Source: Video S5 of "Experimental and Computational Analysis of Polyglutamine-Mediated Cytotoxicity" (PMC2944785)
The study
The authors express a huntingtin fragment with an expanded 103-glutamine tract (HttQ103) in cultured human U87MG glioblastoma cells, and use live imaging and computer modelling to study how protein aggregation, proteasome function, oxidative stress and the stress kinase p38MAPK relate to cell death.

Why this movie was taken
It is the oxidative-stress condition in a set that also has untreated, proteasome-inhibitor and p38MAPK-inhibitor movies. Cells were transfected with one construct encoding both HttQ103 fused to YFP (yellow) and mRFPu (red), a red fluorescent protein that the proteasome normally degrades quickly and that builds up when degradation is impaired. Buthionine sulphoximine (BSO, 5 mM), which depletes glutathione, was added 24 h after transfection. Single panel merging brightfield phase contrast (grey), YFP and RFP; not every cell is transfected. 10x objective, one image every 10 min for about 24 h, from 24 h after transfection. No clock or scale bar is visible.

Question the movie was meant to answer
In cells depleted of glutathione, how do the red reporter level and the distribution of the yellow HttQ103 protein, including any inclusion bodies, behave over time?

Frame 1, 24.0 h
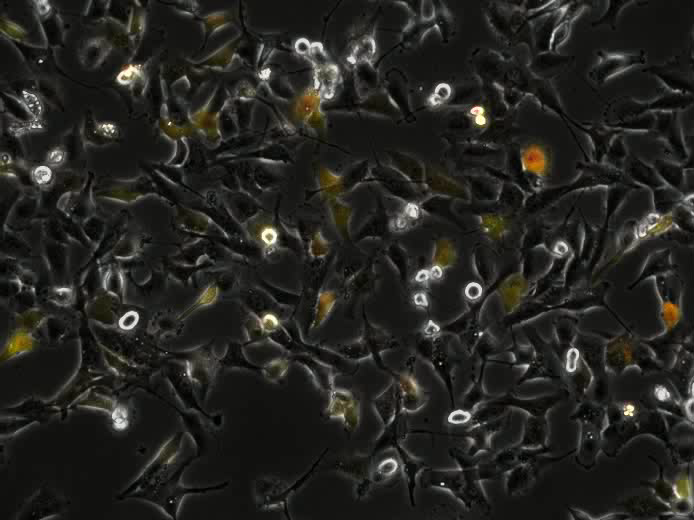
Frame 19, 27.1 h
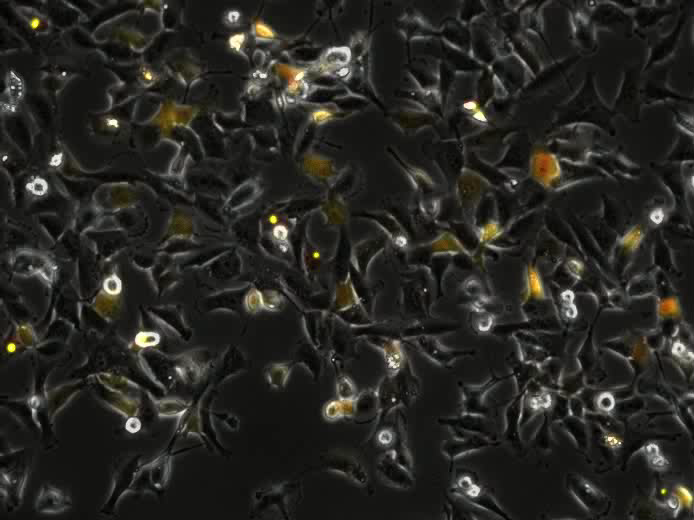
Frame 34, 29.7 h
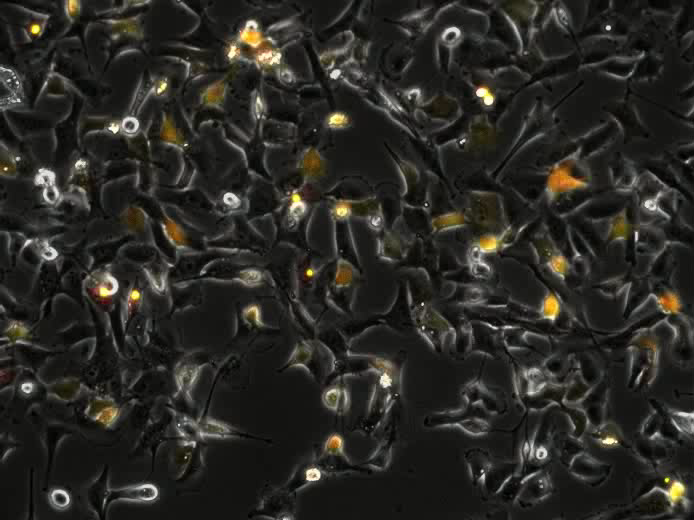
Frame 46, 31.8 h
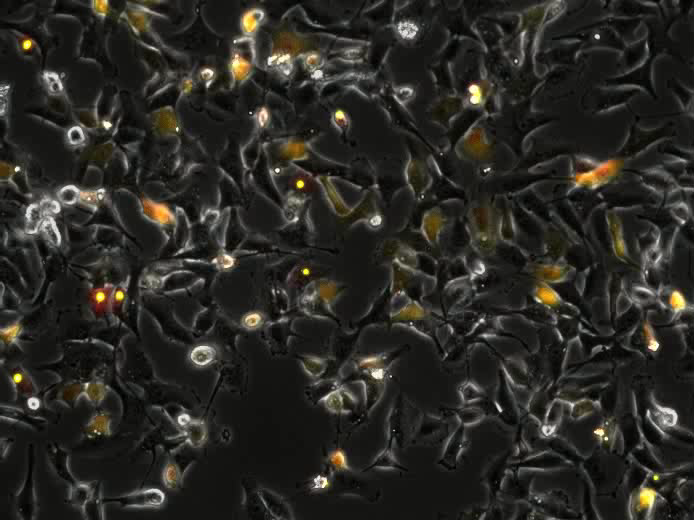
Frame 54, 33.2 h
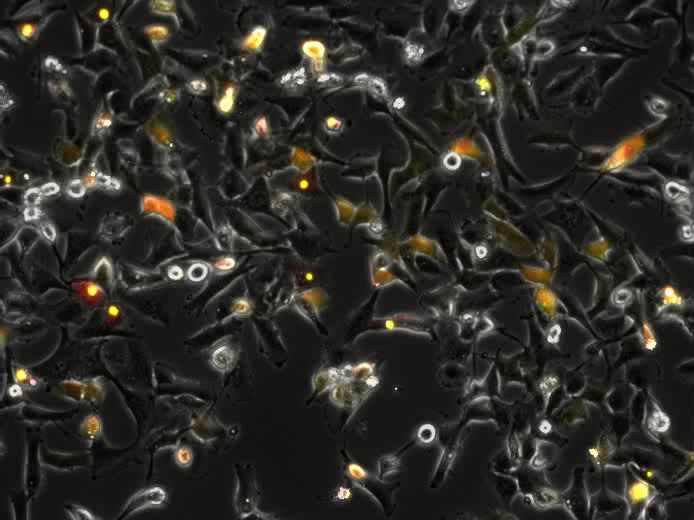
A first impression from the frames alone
A cell that kept HttQ103 diffuse for about 17 h shows an inclusion in one daughter within about 20 min of dividing; the sister stays diffuse. Seen: this cell is among the brightest from 24.0 h. It can be followed without a resolvable inclusion until it rounds (40.7 h) and splits (41.4 h). One daughter has a compact spot by 41.6 h and a clear focus by 41.8 h, while the sister still has diffuse HttQ103 at the end. Inference: the long wait followed by prompt condensation makes chance less comfortable. Mitotic rounding could concentrate HttQ103, mitosis could alter chaperone or proteasome activity, or one daughter could inherit a small pre-formed seed. Cells dividing at 33.8 and 46.8 h showed no inclusion within about an hour, so this is one case and not a rule.

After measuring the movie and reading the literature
One daughter cell forms huntingtin clump after division
A cell whose mutant huntingtin stayed evenly spread for about 17 hours divided, and within about 10 minutes one of its two daughters gathered its huntingtin into a single clump while the equally loaded sister did not, but with only four divisions seen in one field this may be chance timing.

What could not be tested comes first. No division of a diffuse, yellow cell was found in the untreated or SKF86002 fields, so the idea that mitosis prompts inclusions rests on one field and four divisions, one only probable.

The observation itself is real. Video S6 is the same field without the phase image. The parent shows no focus in any of frames 1-96; a white spot on it in the merge is phase-bright material. At frame 102 it has cleaved into two smooth, unsaturated daughters with nearly equal yellow (28.8k, 32.7k) and red (48.7k, 52.3k) signal. One frame later, about 10 minutes, one daughter has a focus, and by the next frame most of its HttQ103 is there. The sister is still diffuse 6.6 h later. Unequal inheritance of protein amount is excluded for this pair. An unresolved seed is not: the rounded cell was saturated for four frames.

Of four divisions, one gave an inclusion within an hour. All three followed beyond two hours gave one in a single daughter, after 10 minutes, 2.1 h and 3.9 h. The 3.9 h case is the division the first reader listed as negative; its sister was checked only to that time. The fourth was followed 1.2 h with none.

Does this beat chance? My count gives about 0.03 onsets per cell-hour, and Figure 3A gives about 0.035. Then 0.70-0.84 onsets are expected against three seen (P 0.034-0.054, rising to 0.12-0.18 for rates of 0.05-0.06). The test is post hoc and includes the case that prompted it. Two measurements do not favour my chance reading: the parent is in the brightest class, where a 17 h wait has probability about 0.2-0.27, and the two later inclusions arose in dim cells, whose rate in undivided cells is low. Against a trigger, delays scatter, 24 of 27 curated onsets followed no detected division, and undivided cells collapse just as fast. Rounding changes integrated yellow by only a third, weak evidence of real concentration.

The source paper does not discuss division in the passages found, and Figures 2 and 3 show none. PMC1750924 already shows one-daughter inheritance of a visible aggresome, de novo aggresomes in inclusion-free daughters, and diffuse cells dividing. What remains is the ten-minute delay and discordance between equally loaded sisters: seen once clearly, with cause untested.

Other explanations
1. Mitosis or early G1 raises inclusion hazard: ~18%. For: 3 of 3 divisions followed beyond 2 h, two of them in dim cells. Against: delays scatter (10 min, 2.1 h, 3.9 h); 3 of 8 daughters in all; P 0.034-0.18 depending on rate; post hoc; one division only probable; one field.
2. One daughter inherited an unresolved seed: ~14%. For: saturated core at frames 98-101 and a 10x objective cannot exclude it. Against: smooth unsaturated daughters at frame 102; delays of hours in the other two need a slow seed.
3. Rounding concentrates HttQ103: ~2%. Projected median doubles but integrated green rises only 45k to 61k, mostly thickness; no focus at frame 102; the sister had the same history.
4. Artefact (saturation, halo, overlapping cell): ~1%. S6 removes the halo, total green is conserved across the split (61.6k to 60.6k), and the focus persists to frame 140.
5. Unequal HttQ103 inheritance: excluded for the index pair; the inclusion daughter had slightly less.

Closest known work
PMC1750924 (Rujano 2006, opened by passages): nearest. Same: live imaging of polyQ-huntingtin cells through mitosis; a visible aggresome goes to one daughter; inclusion-free daughters 'in many cases' form aggresomes de novo as expression continues; its Videos S6 and S7 show diffuse cells dividing. Differs: I found no timing of inclusions in daughters of a fully diffuse mother, and no sister comparison. What is left as new is only the one-frame delay after cleavage and the discordance of equally loaded sisters.
PMC8368079 (abstract only): yeast mHtt inclusion growth above a threshold concentration; no mitosis link in the abstract.
PMC6322900 (abstract only): diffusion-driven polyQ aggresome assembly from small clusters.
PMC12143881 (abstract only): ER aggregates cleared through mitosis; opposite direction, different protein.

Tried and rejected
- White spot on the parent as an early inclusion: absent in S6.
- Bright cell near (150,230), apparent split at frames 105-108 with inclusions at 120-122: never rounds, probably overlapping cells; not counted. If it were a division, both daughters formed inclusions, which would break the one-daughter pattern.
- Rounded cells at (205,468), (171,477), (151,26), (225,97), (339,212), (444,254): no clear division.
- Strict detector missed the frame 66 division; the third detector, top 14 shown, displayed only that one of the four in S6, so its null in S2/S8 is weak. A check recovers all four but was viewed as its top 26 candidates.
- YFP-matched hazard: apertures can include neighbours and bins hold 3-9 onsets, so it is indicative only.

